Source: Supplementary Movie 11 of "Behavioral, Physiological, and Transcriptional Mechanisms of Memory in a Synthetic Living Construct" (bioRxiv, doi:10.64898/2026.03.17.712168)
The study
The authors make basal Xenobots, self-rounding, self-propelled spheres grown from ectodermal explants (animal caps) of stage-9 Xenopus laevis embryos, with no sculpting or genetic editing. They have no nerves or muscles and move by beating cilia on multiciliated surface cells. The authors test how Xenobots respond to chemical stimuli.

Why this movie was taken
It looks at the cilia directly, before and after adding embryo extract (crude homogenate of crushed Xenopus embryos). Xenobots are mature (day 7). Cilia and cell membranes are stained with a membrane-inserting fluorescent dye (FluoVolt according to the methods), shown mainly in green; here it serves to outline the cilia. Left panel "- Extract": before; right panel "+ Extract": after. Whether both panels show the same cell is not stated. The extract can carry visible particles into the field. Resonance-scanning confocal, about one frame per 70 ms, too slow to measure beat parameters; the printed clock runs from 0 to 10.705 s in both panels. Scale bars 5 µm.

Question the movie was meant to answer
How do the cilia of individual cells move before and after embryo extract, and is there any overt difference?

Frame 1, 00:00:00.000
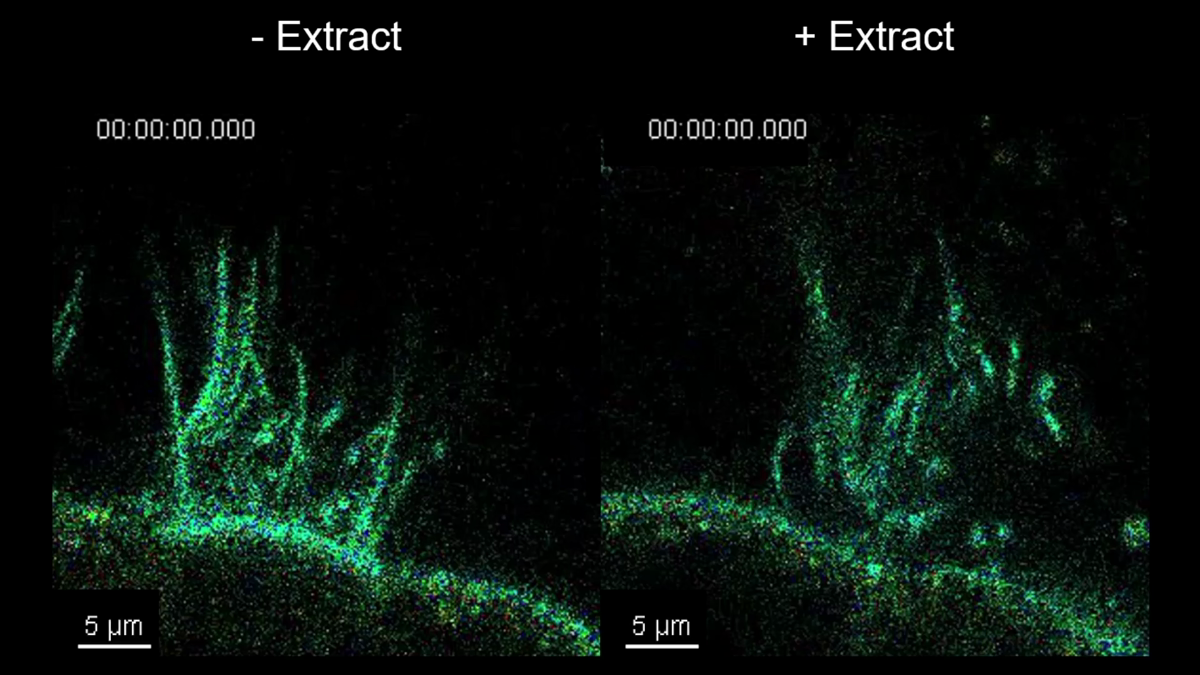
A multiciliated cell on the Xenobot's surface carries a tuft of motile cilia, each a membrane-sheathed axoneme anchored by a basal body beneath the apical membrane. In such cells generally, ATP-driven dynein arms slide the microtubule doublets to bend the cilium, giving a fast power stroke and a slower, curled recovery stroke. With no muscle or nerve, the Xenobot swims by the summed push of these tufts, so a chemical could change its movement by altering how the cilia beat. The experiment asks whether embryo extract does this visibly; extract is already present when the right-hand recording starts.

The membrane dye outlines the curved apical surface and a tuft in each condition, with cilia reaching roughly 15–20 µm into the medium. Before extract, several stand nearly upright while others bend near the base, so the cilia are caught in different postures. With extract, the tuft is still present and similarly tall, with arched and slanted cilia. Its many short segments are probably cilia crossing the thin optical section or moving during the scan, rather than broken shafts. Small rounded bodies near the surface are probably extract particles, though cilia in cross-section could look similar. One frame cannot show beating, and these may be different cells, so no effect can yet be inferred.

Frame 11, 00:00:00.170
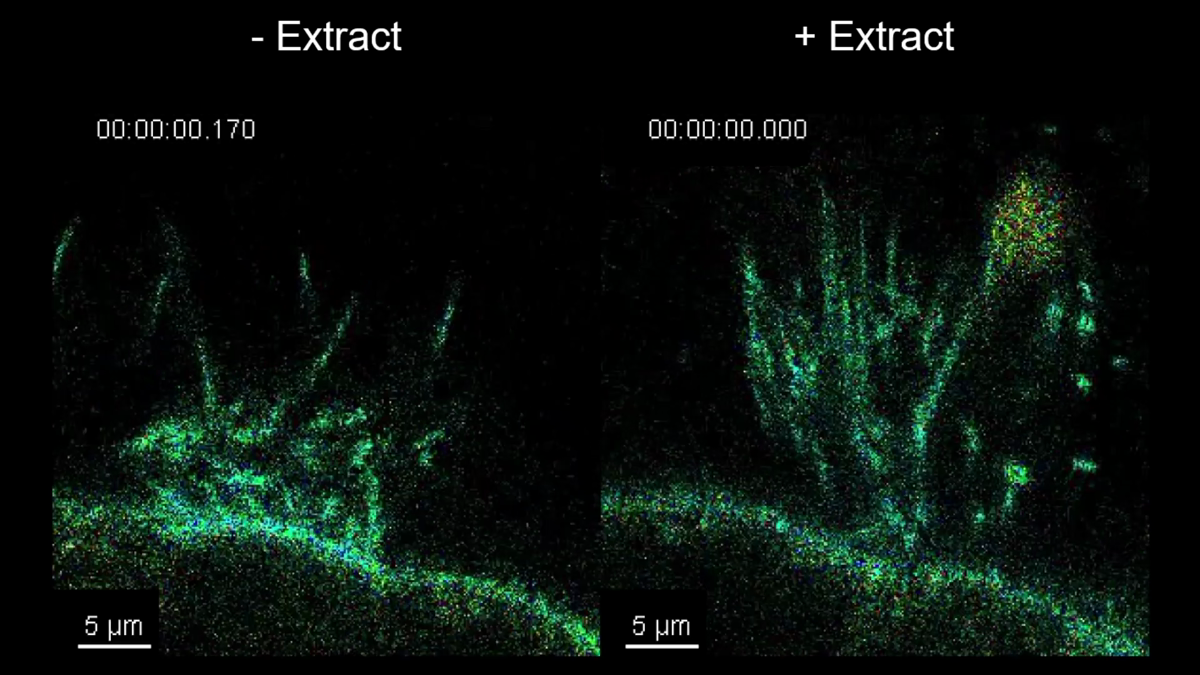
The cilia are actively beating in both conditions: each tuft has taken up a new shape while the apical surface beneath it has held its place, so the cilia are moving rather than the whole cell. Before extract, the cilia that stood upright are largely gone from that posture one scan later, at most 0.17 s. Many shafts now lie folded within a few micrometres of the membrane, as a curled recovery stroke or the end of a power stroke would place them, while a few distal segments still reach high, so the tuft is not all in one phase. With extract, the tuft has opened into a fan of nearly straight cilia reaching up to about 25 µm, somewhat more than I estimated earlier.

Cilia of embryonic Xenopus epidermis beat at about 20–30 Hz [PMC7616087], so whole strokes may fall between scans, and the opposite postures are probably different moments in the cycle, not an extract effect. A body about 5 µm across, probably yolk or cell debris from the extract, has arrived beside a cilium's tip, perhaps carried by ciliary flow.

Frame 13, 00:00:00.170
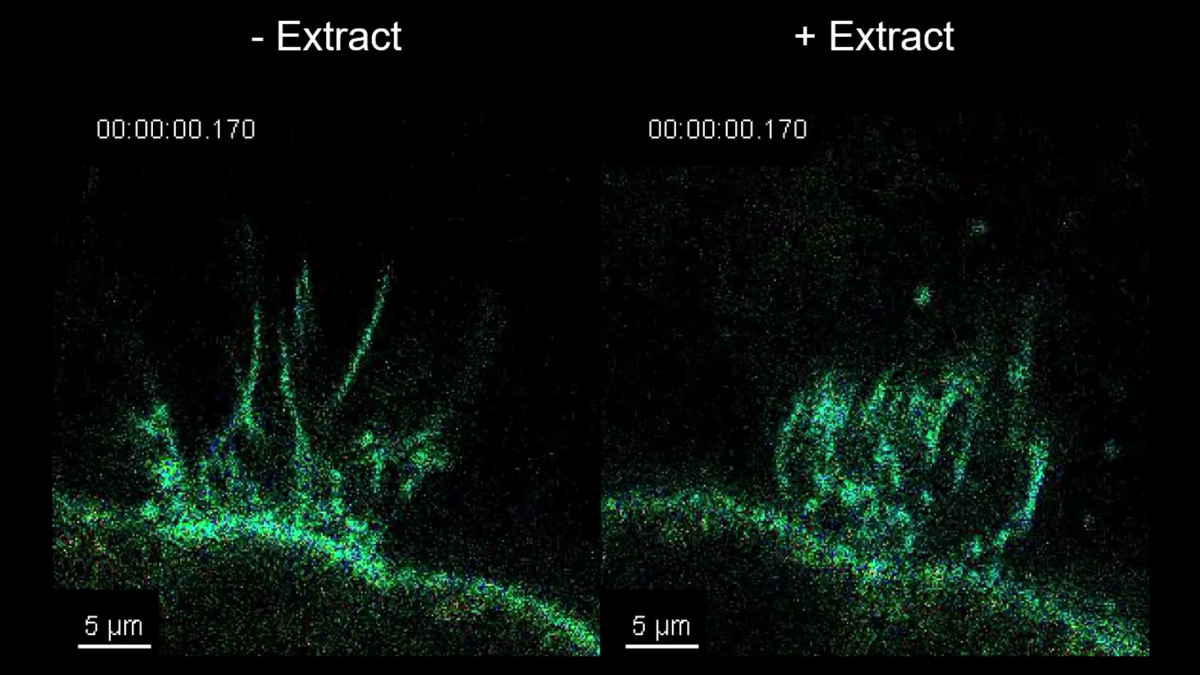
The two tufts have now roughly swapped postures, which supports reading those shapes as phases of the beat cycle rather than an effect of extract. Before extract, several cilia again stand nearly straight, about 18–20 µm above the membrane, while neighbours on both flanks stay bent low, so cilia of one tuft still differ in phase. With extract, the tall fan has given way to a lower dome of arched shafts, mostly within about 12–15 µm of the surface, and one cilium at its edge bends sharply near its base. Dynein-driven bending therefore evidently continues in extract, although sparse sampling cannot separate power from recovery strokes.

The large body has left the optical section and most small particles have gone or shifted, probably swept by ciliary flow, though drift out of plane is possible.

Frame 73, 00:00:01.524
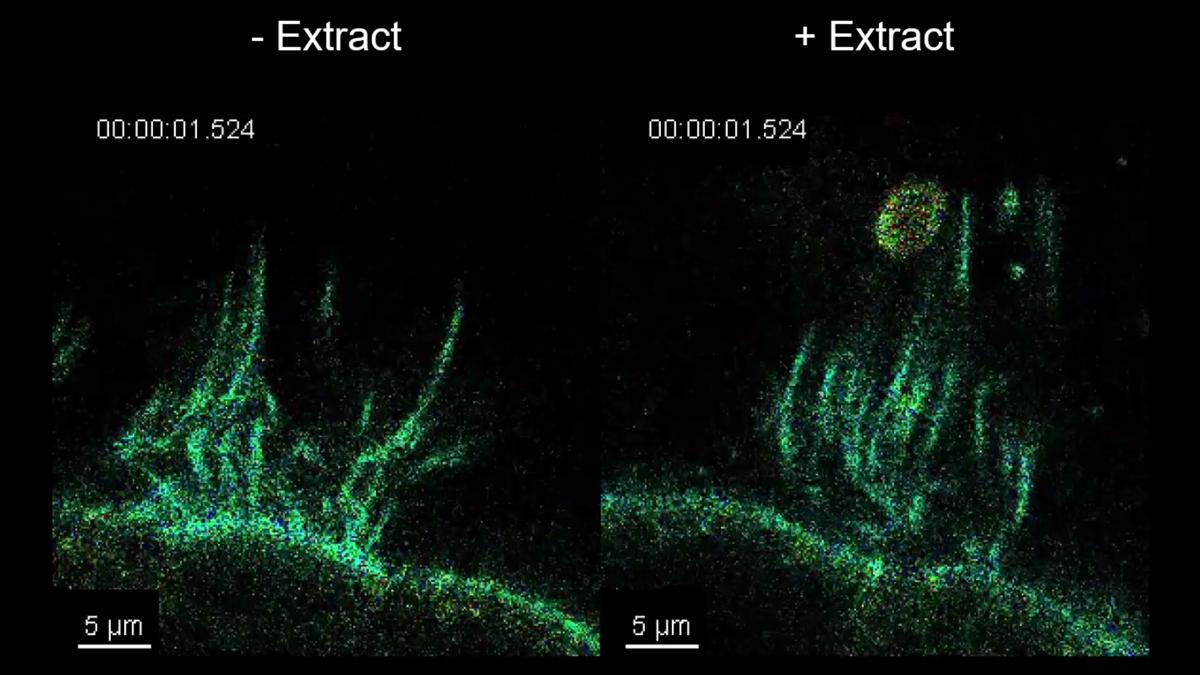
Both tufts keep beating through this 1.35 s, so extract has neither stopped the cilia nor made the cell shed them. Before extract, the cilia remain spread across phases: some now stand nearly 20 µm above the membrane, one on the flank sweeps up in a long curve, and others lie folded close to the surface.

With extract, one flank and the middle of the tuft have repeatedly extended to 20 µm or more and collapsed into a low dome, often from one scan to the next, and they are now a mid-height array of nearly parallel, gently curved shafts. The tuft does not move as one unit, because at about 0.67 and 0.88 s one flank is curled or low while straight shafts stand on the other. In multiciliated cells generally, aligned basal bodies and hydrodynamic coupling help neighbouring cilia beat together, and that probably explains the parallel arrays. The apparent rise-and-fall rhythm may be an aliased version of faster beating.

A roughly 5 µm body is again above the tips, either the earlier one recirculating or another particle, probably moved by ciliary flow.

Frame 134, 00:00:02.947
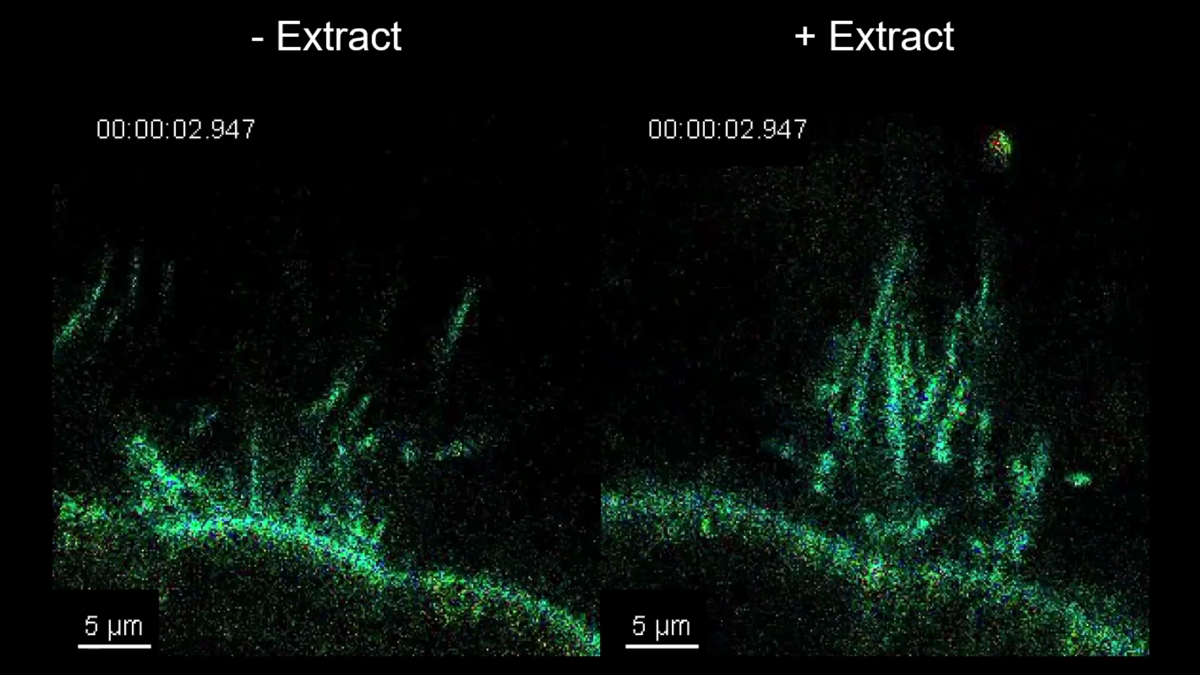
Both tufts go on cycling between extended and folded shapes, so the cilia still show no overt failure in extract. Before extract, some cilia stretch to about 20 µm while others stay low. By now most shafts lie close to the membrane, with one distal length still reaching nearly 20 µm. The shafts to one side probably belong to a neighbouring multiciliated cell.

With extract, the cilia separate into groups leaning apart in a V, then several stand as a straight, nearly parallel bundle about 25 µm tall, and within roughly 0.15 s they become a shorter, uneven cluster. Neighbours align locally, probably through hydrodynamic coupling, but phase still varies across the cell, as it does without extract.

Grainy bodies about 3–6 µm across lie above the tips in several consecutive scans around 2.2–2.3 s, changing size and outline. They are either several extract particles or one turning in and out of the optical section, and ciliary flow probably carries them past.

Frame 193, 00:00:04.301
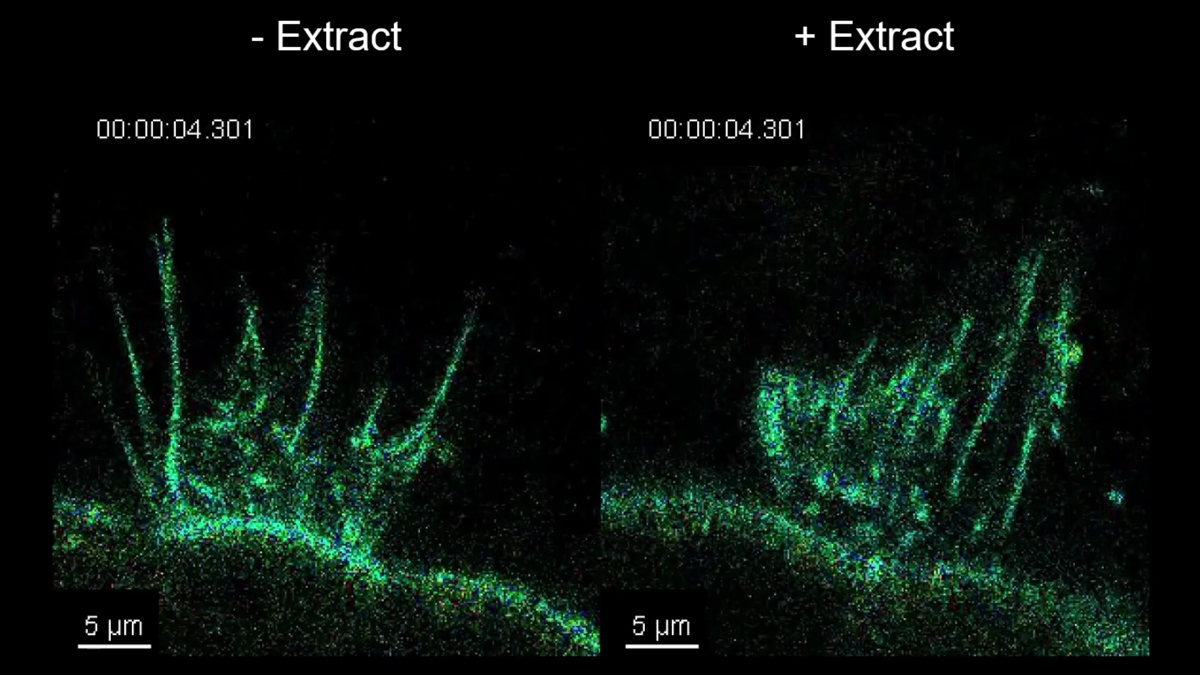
The cilia in both conditions keep cycling through bent and extended shapes, and the tufts show a spatial arrangement: cilia at different positions on one cell occupy different stages of the beat. Before extract, the mostly folded tuft is replaced one scan later by several straight shafts about 20 µm tall, folds again in the next scan, and goes on alternating. It ends with nearly straight cilia up to about 20 µm tall on one flank, curved ones leaning outward on the other, and folded shafts between.

With extract, the cilia stand in tall bundles, splay apart and regroup. They finish graded across the cell, from hooked, low shafts at one edge to straight, slanted ones over 20 µm high at the other. This may be a snapshot of a metachronal wave, in which hydrodynamic coupling offsets neighbours' phases, but the sampling is too sparse to show it travelling.

Many shafts in extract lack visible bases, probably because they cross the optical section obliquely. A small particle touches or overlaps one outer cilium, without evident arrest of the tuft.

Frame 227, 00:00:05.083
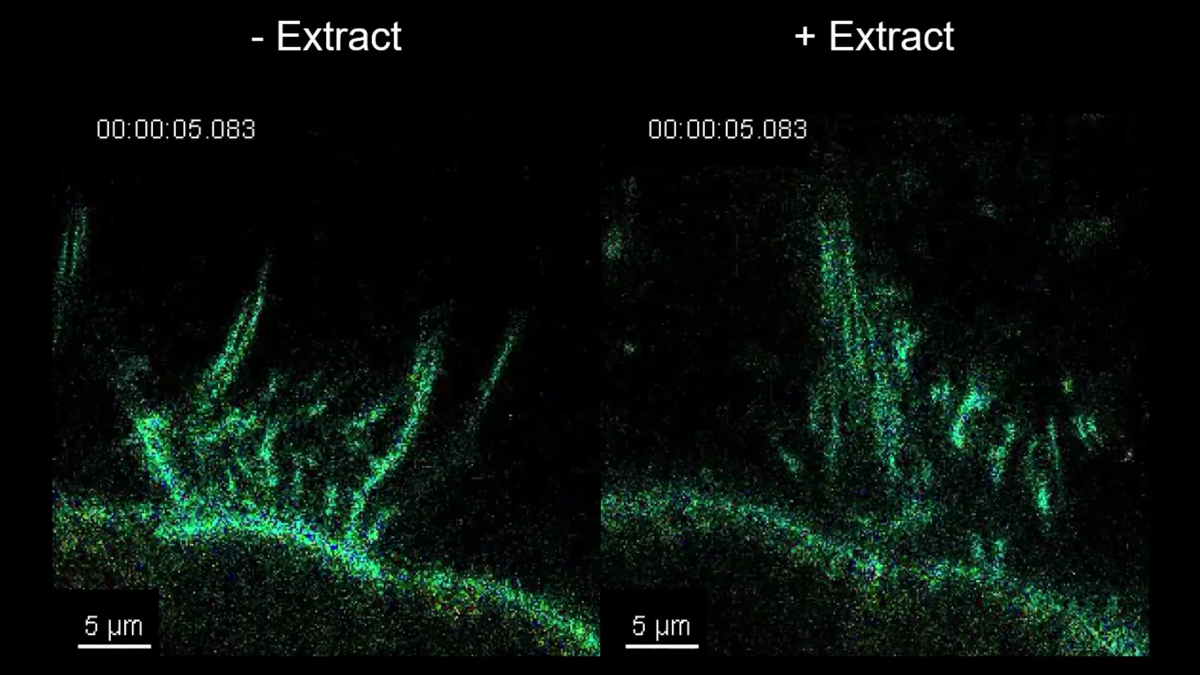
The cilia take up very different shapes from one scan to the next, about 70 ms apart, in extract as well as before it, so their dynein motors are still bending the axonemes fast. At the 20–30 Hz reported for embryonic Xenopus epidermis [PMC7616087], one or two whole beats would fit in that gap. Before extract, shafts arching low over the apical membrane are replaced one sample later by straighter, slanted cilia reaching about 19 µm. With extract, the edge where cilia were hooked now carries a tall bundle of about 22 µm, while the opposite, previously straight side shows only short segments.

The hooked or curled edge in extract has recurred every second or third scan, about every 0.14–0.21 s. That suggests regular beating of this flank, but the rhythm is probably aliased and should not be read as the beat period.

A roughly 4 µm round body, probably yolk or debris, meets a ciliary tip and is gone within about 0.15 s, with no visible stalling of the tuft. Ciliary flow probably carried it off.

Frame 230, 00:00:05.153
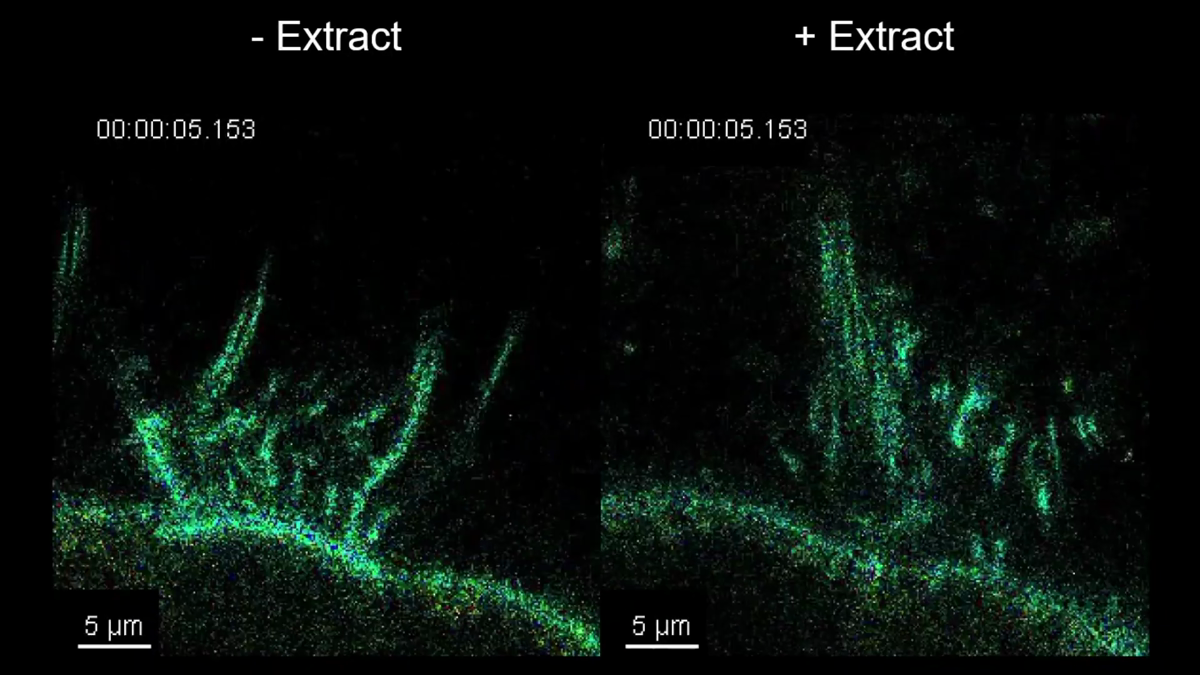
The cilia show no new movement here, and this should not be read as a pause in beating. Every shaft, the apical membrane, the drifting particles and even the grainy background are the same in both conditions although the clock has advanced 0.07 s. Live cilia and fresh detector noise would not repeat so exactly, so this is almost certainly one scan shown twice under a new clock reading.

The step therefore says nothing about whether extract slows or stops the dynein motors, and the tall bundle in extract has not been shown to hold its posture. It also means that the clock and the images can be out of step, so the times attached to single postures, including the 0.14–0.21 s recurrence, are only approximate. The evidence for continued beating in extract still rests on the earlier changes in posture.

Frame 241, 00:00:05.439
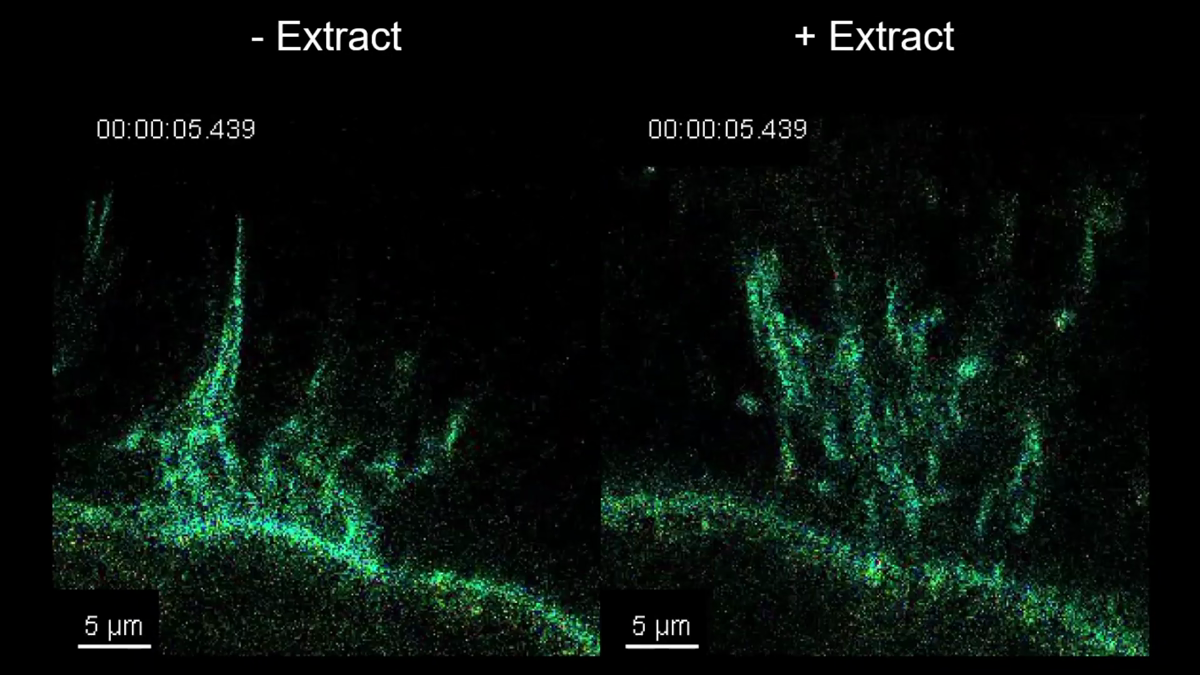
The cilia resume visible shape changes in both conditions, which confirms that the last step was a repeated scan rather than a pause. Before extract, shafts on one flank stand up, then one bends sharply a few micrometres above the membrane with its outer length still upright, as dynein-driven bending confined to part of the axoneme would produce. The tuft then drops low, and several shafts converge into a spire about 21 µm tall while neighbours stay folded.

With extract, a fan of straight cilia splits into diverging groups, becomes a lower array of parallel, slanted shafts, and spreads again. A diffuse body among the shafts is followed by a sharp oval one, about 4 by 6 µm, at the tips, which is gone by the next distinct scan. If these are the same body, the cilia or their flow probably pushed it outward. Its emission differs from that of the stained cilia, supporting yolk or other extract debris. Beating continues through this contact, with no overt impairment.

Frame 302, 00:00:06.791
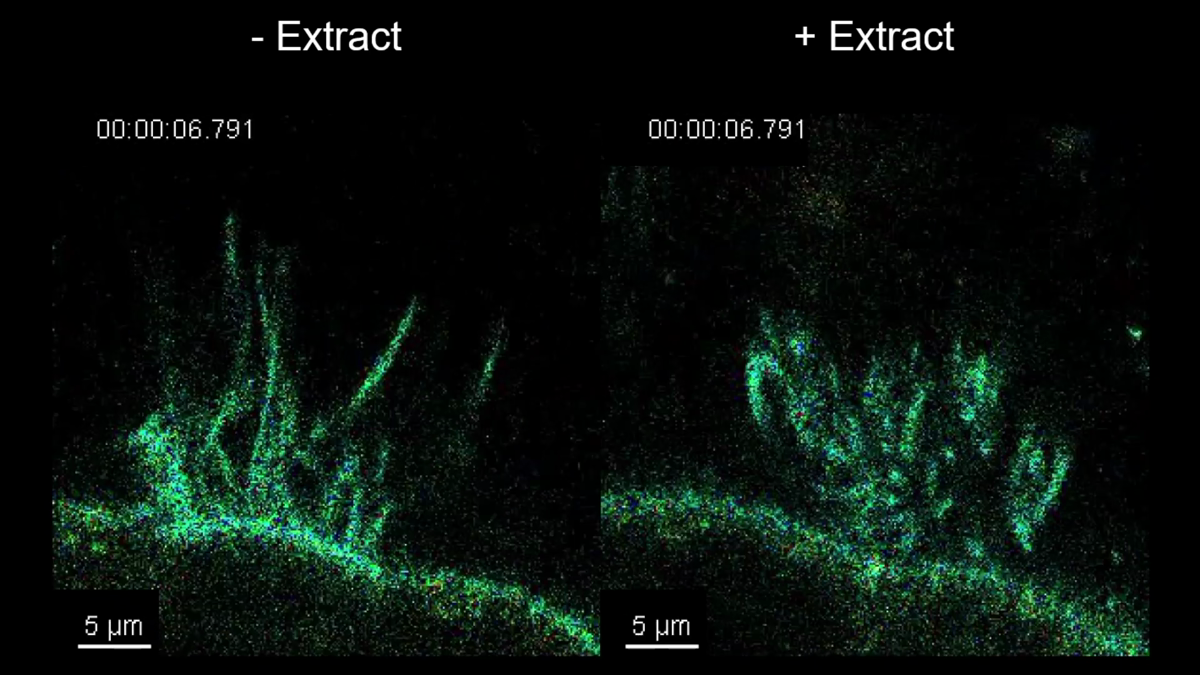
The cilia in both conditions keep moving through the same repertoire of standing, leaning, hooked and folded shapes, so extract still causes no overt loss of motility. Before extract, standing cilia give way to a mostly folded tuft. Tall shafts then reappear on one flank, leaning outward, and about 0.4 s later the tallest stand mid-tuft and slant on the opposite flank, while the first flank is bent low. This looks like a phase shift crossing the cell, as hydrodynamic coupling could produce, but several unseen beats between samples could give the same impression.

With extract, low domes alternate with taller, slanted shafts. At one point a single cilium or pair at the edge reaches about 25 µm while its neighbours stay low, again showing that the tuft is not in one phase. The curled or hooked edge keeps returning, mostly every second or third scan, so this flank probably beats regularly, although the rhythm seen is probably aliased. A rounded 2–3 µm body, probably extract debris, passes near the tall tip without visibly stalling the tuft.

